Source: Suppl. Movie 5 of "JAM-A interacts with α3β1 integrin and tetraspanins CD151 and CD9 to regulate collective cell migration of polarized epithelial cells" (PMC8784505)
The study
The authors grow MDCKII dog kidney epithelial cells as a sheet, remove a silicone stamp so that the sheet can move into a cell-free area, and test what the cell-cell adhesion receptor JAM-A does in migration, using doxycycline-inducible JAM-A shRNA.

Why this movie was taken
It is the control (no doxycycline, shRNA not induced) for a comparison with JAM-A-depleted cells. Cells expressing LifeAct-mCherry (red) or LifeAct-EGFP (green), which label F-actin, were mixed at 1:5 on collagen-I. Left: confocal fluorescence, with areas where red and green cells overlap highlighted in yellow; the authors use this overlap to measure cryptic lamellipodia, protrusions that reach beneath the cell in front. Right: ImageJ analysis of the overlap, with increases in area white and decreases black. Z-stacks every 3 min for about 10 h, starting 6 h after stamp removal by the methods; the printed clock runs from 0 to about 9 h 48 min. Scale bar 10 µm.

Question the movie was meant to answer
How do the areas of overlap between neighbouring control cells change over time, and where, while the cells migrate as a collective?

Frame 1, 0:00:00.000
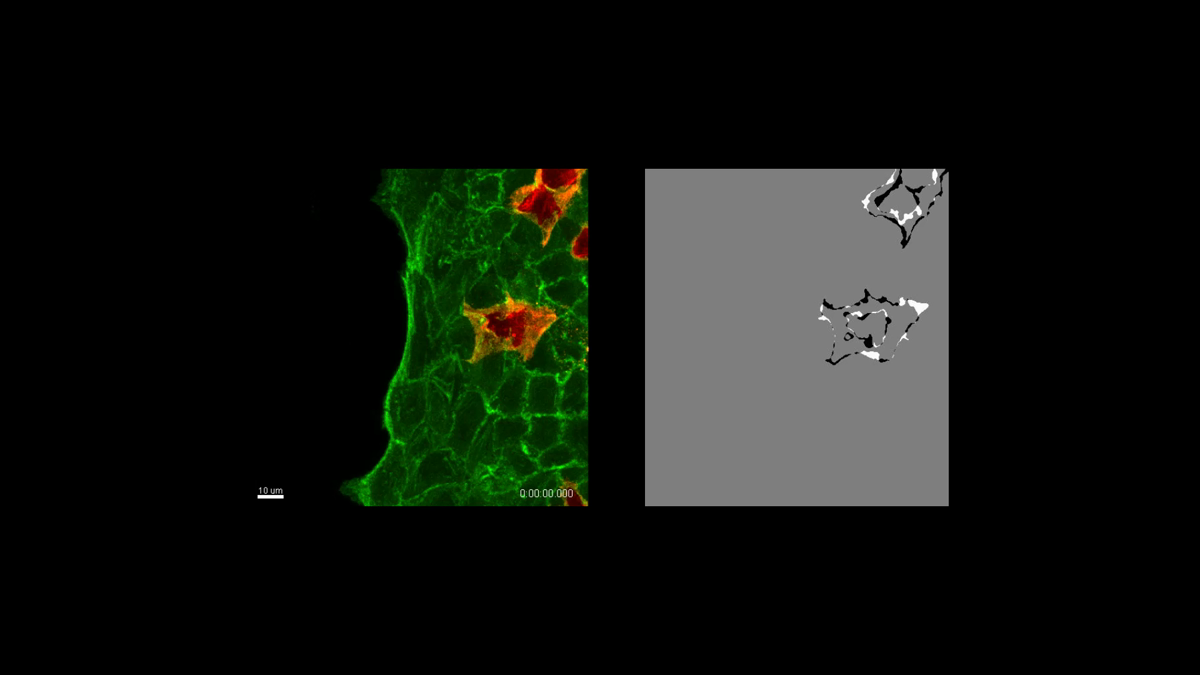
An MDCKII sheet moves as one because its cells pull on the collagen beneath them while staying coupled through junctions linked to cortical F-actin. In migrating epithelia, cells at the free edge extend lamellipodia over open substrate, and followers can push cryptic lamellipodia beneath the cells ahead; in wounded MDCK sheets, blocking Rac in the first row does not stall closure but blocking it in three rows does (PMC3053312). Because mCherry and EGFP cells are mixed, one cell's reach across another registers as LifeAct overlap, though overlap alone does not say which cell lies underneath. These uninduced cells keep JAM-A, so they set the baseline for asking whether its loss changes that behaviour.

The sheet already borders open space. A thick F-actin bundle follows its concave margin between two more advanced regions, probably a contractile supracellular cable holding back the edge between them; the lower region ends in a small, broad protrusion. Behind the margin, followers retain actin-rich cell borders and a packed, polygonal arrangement. An mCherry cell a few cell widths back has angular extensions and a broad rim of overlap with its EGFP neighbours, about 430 µm² around an overlap-free centre and divided evenly between its gap-facing and rear sides. The analysis, which scores each image against the one about 6 min later, marks both gains and losses around this rim, with a large gain at a corner facing away from the gap, so contact is being remodelled on several sides, with no clear forward bias yet.

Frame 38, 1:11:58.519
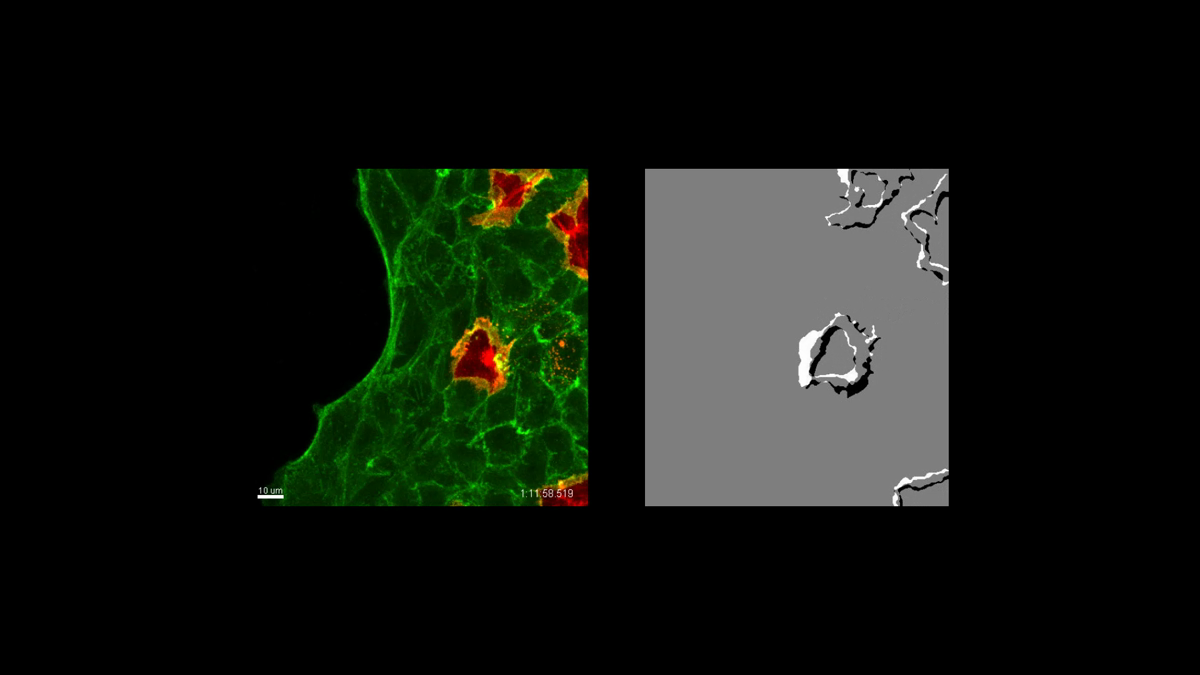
The mCherry follower has gone from pulling in several directions to being compact and travelling with the sheet. Within about 20 minutes it pushes a blunt, actin-rich lobe under or over EGFP neighbours, sideways along the margin toward the fast-advancing region. That lobe lengthens, then is absorbed into the cell outline by about an hour. Meanwhile the corner that faces away from the gap, where the first analysis showed a gain, is drawn into a tapering tail and thins to a strand; by 1:12 only a short spike remains, so it was a trailing attachment. Its release probably let the cell compact: its overlap falls from about 430 to 290 µm² while its body shifts about 12 µm forward and 13 µm sideways.

Two thirds of the remaining overlap now lies behind the overlap-free centre. The analysis, scoring the next 6 min, shows a broad gain of about 100 µm² on the gap-facing side and losses at the rear. That gain is thicker than the roughly 2 µm the body moves in that time, so it marks a new front more than translocation. The lower region advances about 28 µm, against about 7 µm at the cable-lined concavity, which may steer this follower's diagonal path.

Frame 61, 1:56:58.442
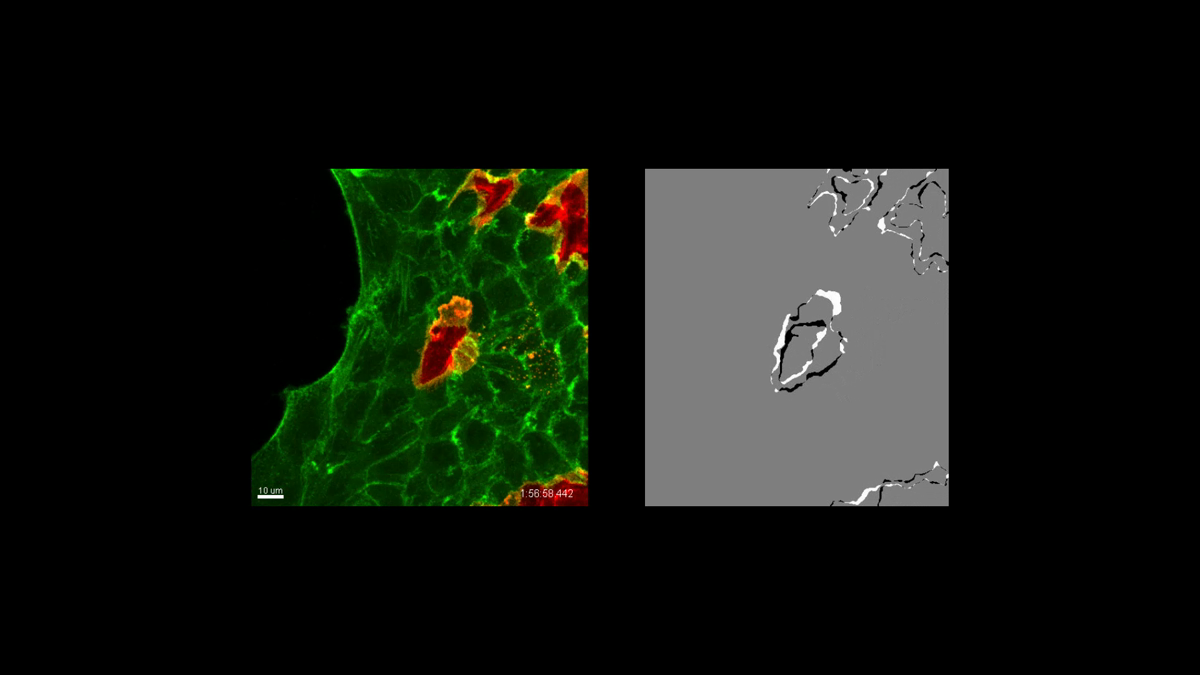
The mCherry follower keeps advancing with the sheet while its protrusions switch direction. By 1:27 it spreads a broad actin-rich sheet across the EGFP cells ahead, which by 1:33 has shrunk to a small lobe pointing toward the lower advanced region. As that lobe withdraws, a new one grows from the opposite end, reaching about 12 µm along the margin by 1:57 and giving the largest overlap gain. Local Rac-driven actin assembly probably competes between the sites. This weakens my suggestion that the lower region steers the cell.

At its rear, a rounded overlap patch persists from about 1:33, rich in EGFP-LifeAct and continuous with filaments fanning from the cell behind. That follower is probably reaching under its mCherry neighbour or pulling on their junction. By 1:57 about three quarters of the mCherry cell's overlap lies on its rear side, so most contact area here is not its own forward reach.

The concave margin and the follower both advance roughly 15 µm, so the thinner outlines of gain and loss along the cell's sides largely record translocation. The marginal F-actin bundle is slightly weaker but unbroken and the edge stays smoothly concave, so it probably still carries tension. One small lamellipodium breaks out beside an F-actin-dense stretch by about 1:27, reaches roughly 8 µm by 1:48 and is smaller again by 1:57.

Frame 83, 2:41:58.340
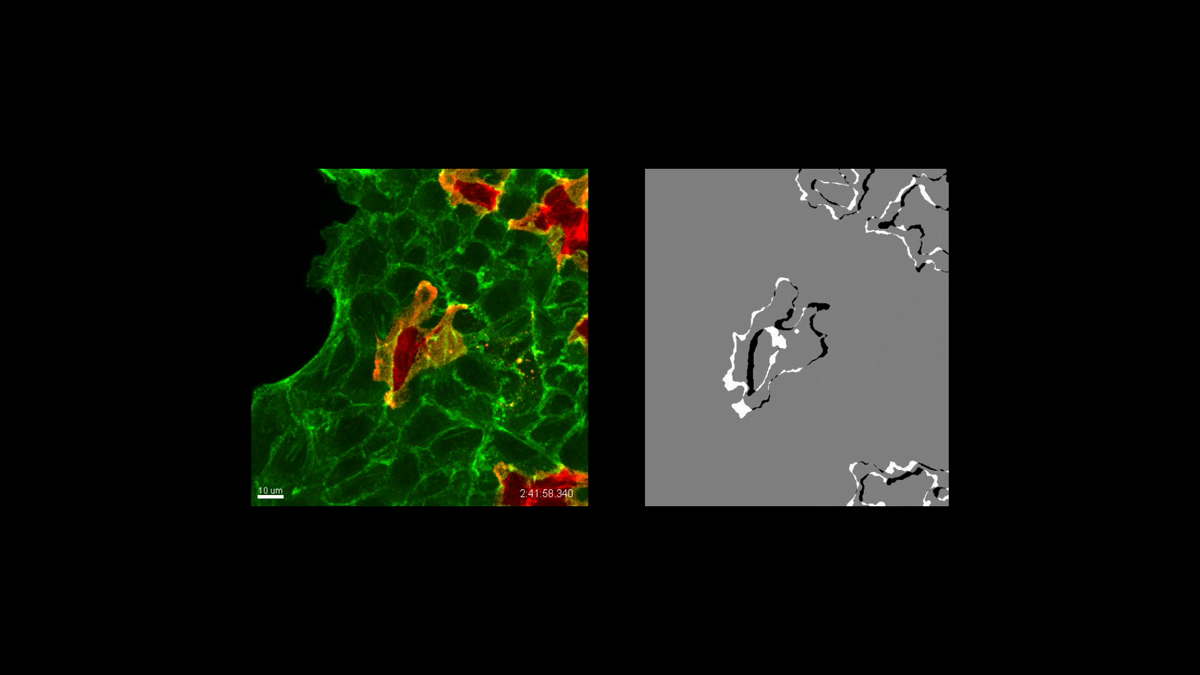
The mCherry follower rebuilds its front while its old protrusion becomes a tail. The lobe that grew along the margin broadens until about 2:12, but its tip then stays almost fixed until about 2:30 while the cell body keeps moving, about 11 µm toward the gap by 2:42, so the lobe is stretched into a narrow, hooked trailing process. A ruffling, actin-rich lamellipodium spreads from the gap-facing side by 2:18. By 2:27 a separate lobe projects from that side and extends along the margin to nearly 20 µm, while a smaller lobe forms at the opposite pole, where a thin strand was already attached. Overlap nearly doubles, from about 365 to 670 µm², so this is spreading as well as travel.

The rear overlap patch also lags and widens as the overlap-free centre narrows, and still holds about two thirds of the overlap. Its EGFP filaments still fit a follower reaching underneath, but stretching of the mCherry cell's rear would also enlarge it.

At the margin, F-actin thickens along the middle of the concavity, but above it the bundle is lost: from about 2:24 edge cells push lamellipodia there, and between 2:27 and 2:42 that stretch jumps forward by about 13 µm, leaving a sharp notch next to it. Protrusion thus replaces the cable in one stretch while tension probably persists in the next.

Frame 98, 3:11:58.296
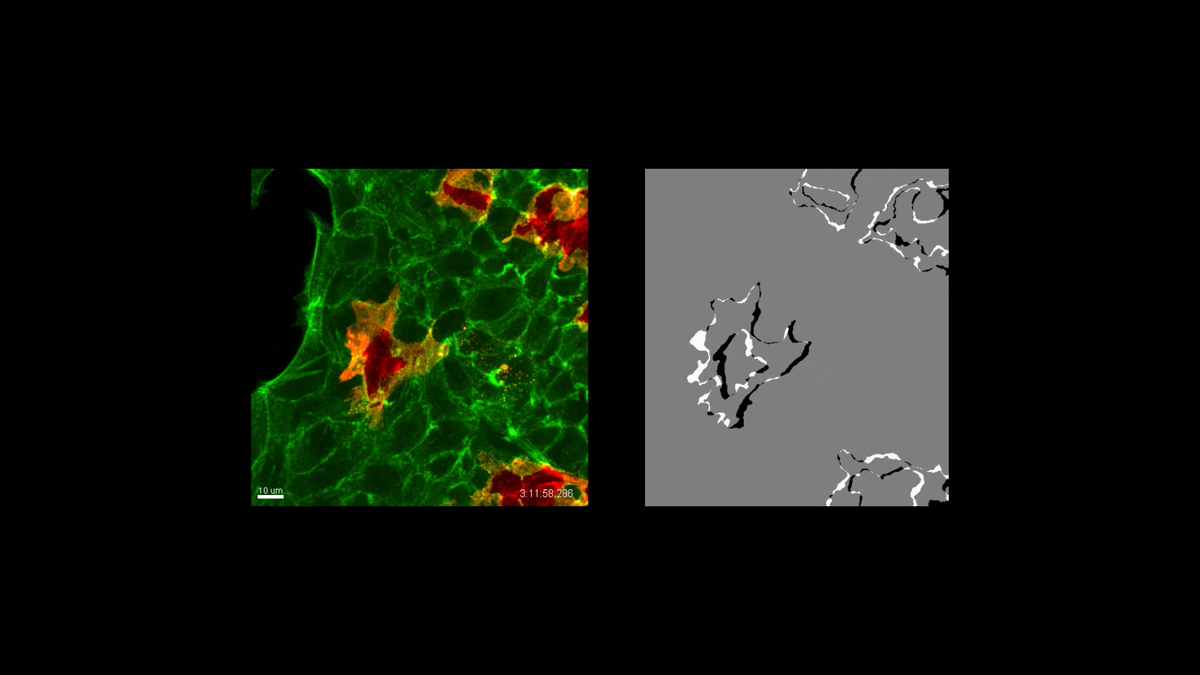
The mCherry follower replaces its protrusion along the margin with a broad front facing the gap, so its leading edge again matches the direction of sheet travel. By 2:51 separate lobes emerge from its gap-facing side. The upper ones broaden into a ruffled fan beside the old lobe, which thins to a spike and is mostly retracted by 3:12. Competition between fronts for actin assembly would explain this handover, but neither Rac nor adhesion is visible.

The front overlap is rich in mCherry LifeAct, consistent with the follower's own cryptic lamellipodium, while the rear patch stays EGFP-rich. That rear now tapers and is drawn forward with its hooked tail, while the body advances about 10 µm. Overlap ahead of the centre grows from about 230 to 400 µm² while overlap behind shrinks from about 440 to 360 µm², so the two sides become equal. The analysis fits this, with its thickest gains ahead and its losses along the rear and abandoned lobe.

The concave margin advances by a similar distance. Where lamellipodia had displaced the cable, a new straight F-actin bundle lines the edge by about 3:00, so these cells probably rebuild edge tension after protruding. A spiky protrusion breaks out at an F-actin-dense point below it, supporting coexistence of cable tension and local protrusion.

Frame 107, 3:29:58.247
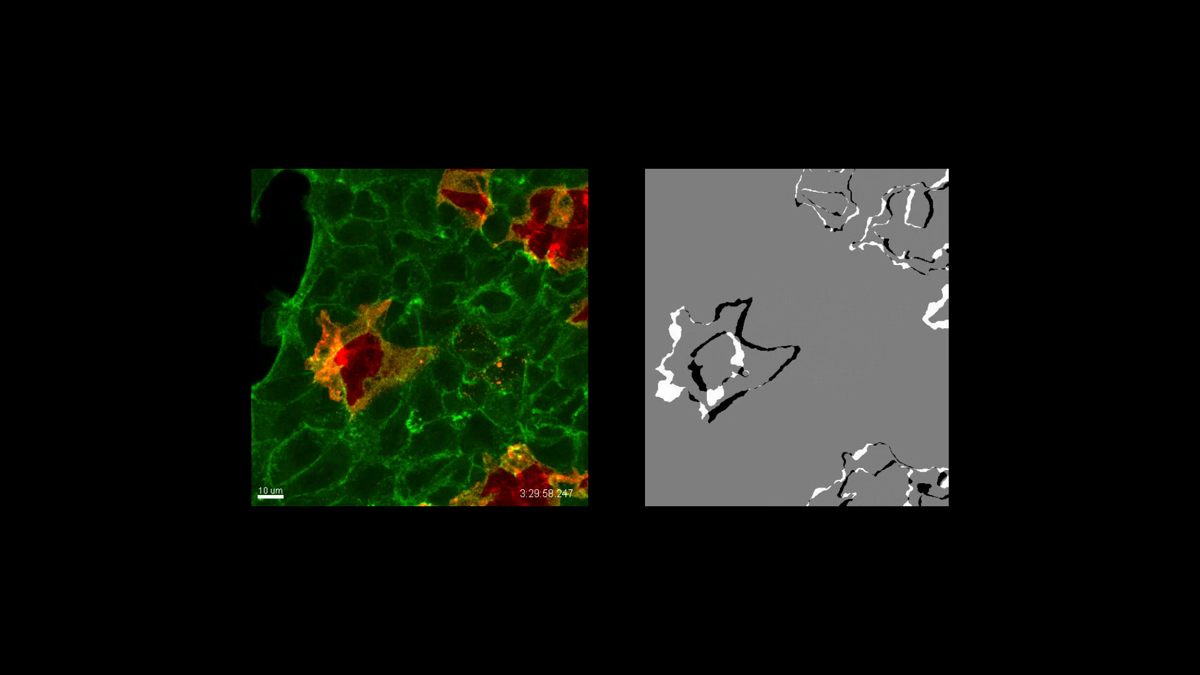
The mCherry follower consolidates several competing protrusions into one front, and its overlap gains now have a clear gap-facing bias, although the overlap itself remains about equal ahead of and behind the overlap-free centre, roughly 400 µm² on each side. The separate lobes seen at 3:12 spread and merge by 3:24 to 3:30 into a broad, ruffled lamellipodium rich in its own LifeAct, consistent with cryptic protrusion against the EGFP cells ahead. The flanking points shrink, the upper one later, with a taut actin filament along its rear edge that suggests contractile withdrawal.

The front gains roughly 13 µm and the body about 8 µm, while the tail tip moves only about 5 µm, so the rear is being stretched. Its side strand disappears and its streaky EGFP F-actin fades into a smooth triangle by 3:24. That favours a stretched, still-attached tail over my idea of a follower reaching underneath.

At the margin, the spiky protrusion broadens into a lamellipodium beyond the actin-dense point, while the edge there advances about 10 µm, so protrusion is probably overcoming cable restraint locally.

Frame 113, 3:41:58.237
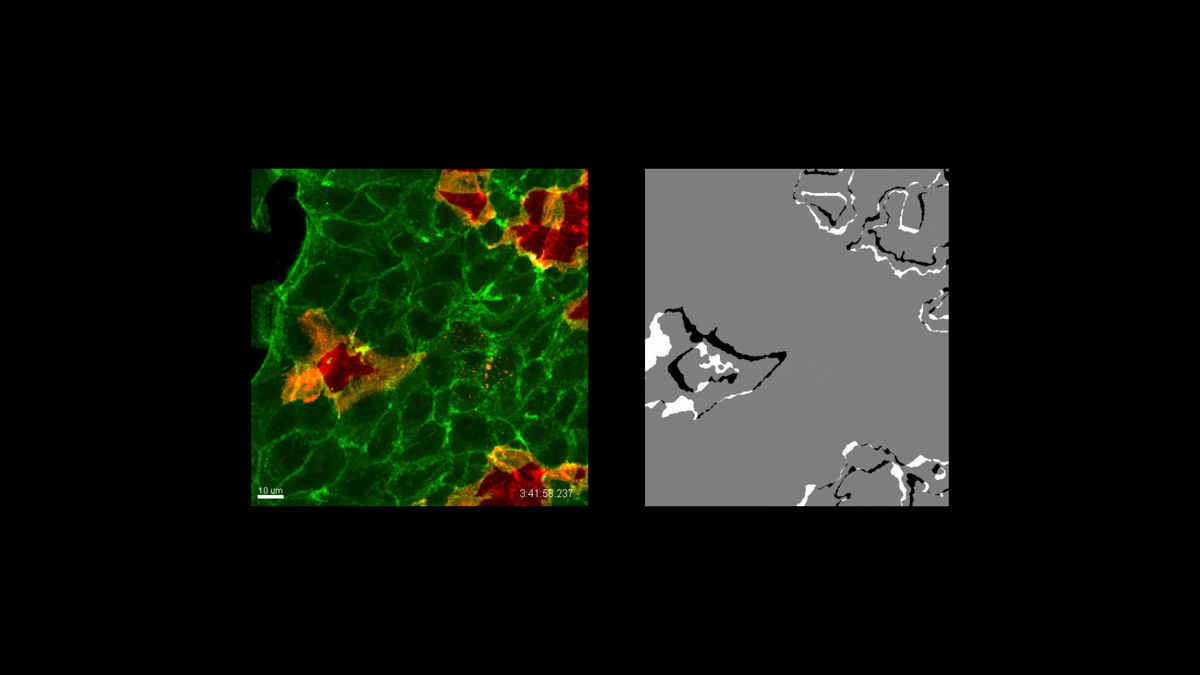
The mCherry follower now releases its rear on one side while its front divides again. The upper rear point stays broad until 3:36, narrows within three minutes to a bright strand, and by 3:42 is mostly drawn in to an actin-rich knot at the cell border. So fast a collapse after slow stretching suggests an adhesion or junction giving way under contractile pull, as its taut filament hinted. The main tail holds, its tip advancing only about 5 µm.

The front I described as consolidated was transient: a cleft deepens, leaving two blunt lobes rich in the cell's own LifeAct, the lower reaching about 8 µm further. Both still face the gap, so polarity persists although protrusion is patchy. Overlap gains lie ahead and losses at the withdrawn corner, though the analysis crops the leading tips. The overlap-free centre also shrinks.

The open concavity narrows as edge protrusions spread, yet the F-actin-lined margin persists beside them.

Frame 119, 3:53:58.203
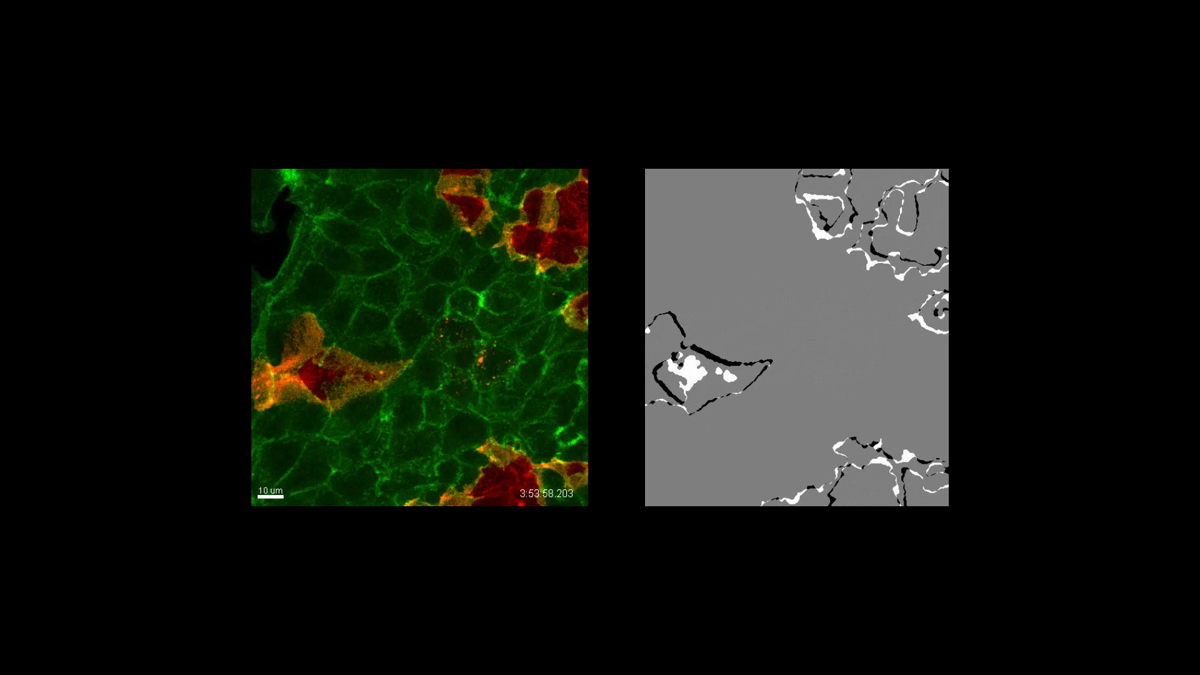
The mCherry follower now extends its front past the EGFP cell directly ahead and across that cell's far border. Its lower lobe frays into several ruffling tips until 3:47. Within three minutes the side tip withdraws and a rounded, LifeAct-rich fan advances about 6 µm, reaching the field edge by 3:54. An EGFP F-actin border crosses this fan without a visible break, the best sign yet that the protrusion slides beneath neighbours whose junction stays closed, although a projected stack cannot prove which cell is underneath.

The upper lobe broadens, then smooths its ruffled rim while keeping its size. Its dimmer LifeAct at 3:54 says nothing about actin assembly, because both reporters drop by about a fifth across the whole field in that one image. Streaks of F-actin join the fan's neck to the body, which moves about 7 µm, while the tail tip follows by about 5 µm. For the first time clearly more of the overlap lies ahead of the overlap-free centre than behind it, about 560 against 330 µm² at 3:48.

The analysis shows rear overlap filling the shrinking overlap-free centre, but crops out the fan and so misses the main forward gain. The open concavity narrows further, with its F-actin bundles intact.

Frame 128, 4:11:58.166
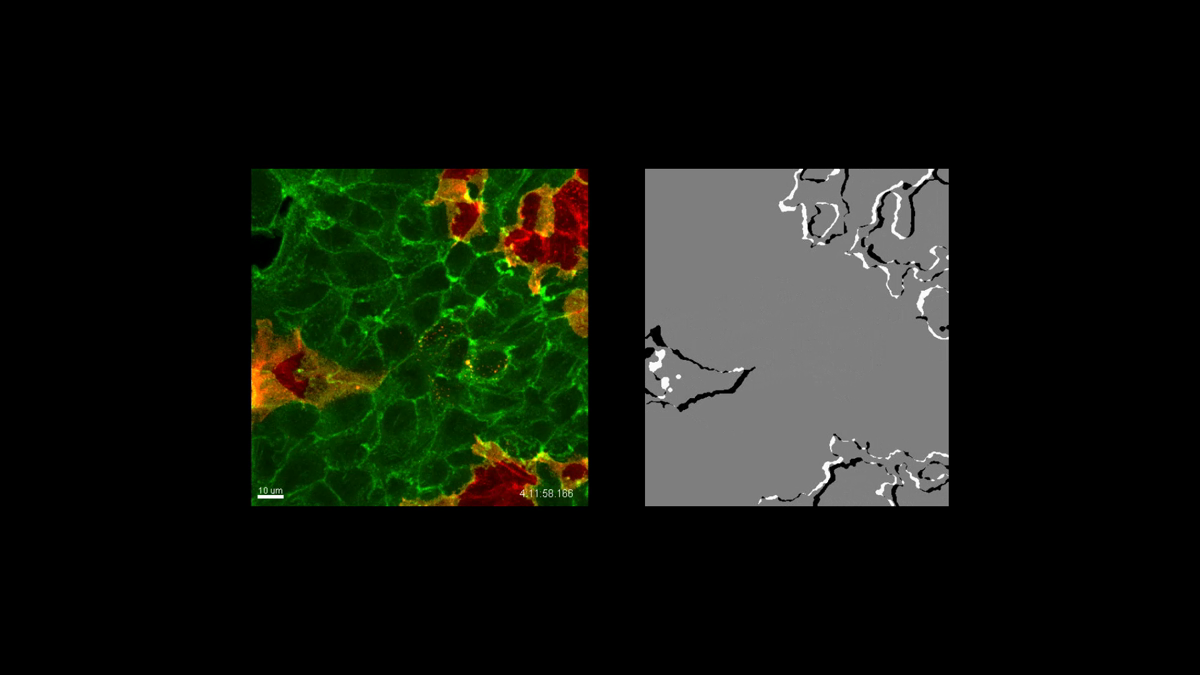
The mCherry follower joins its two lobes into one broad gap-facing front. From 3:57 the upper lobe sprouts a tip on its forward side, and by 4:06 a ruffled, LifeAct-rich sheet is filling the cleft between it and the lower fan. Its rear edge meanwhile collapses into an F-actin-bright spike, so the lobe turns forward rather than simply retracting.

The body advances about 11 µm. The tail tip barely moves until about 4:00, then slips forward and blunts, covering about 10 µm in all, probably as a rear attachment yields.

The overlap-free centre shrinks to a crescent, and an EGFP strand now runs along the tail. EGFP neighbours are probably closing over the mCherry cell behind that centre, which may be its remaining uncovered surface. The analysis shows these gains and the rear losses, but still crops the front.

Edge cells extend across the concavity, dividing the visible open space.

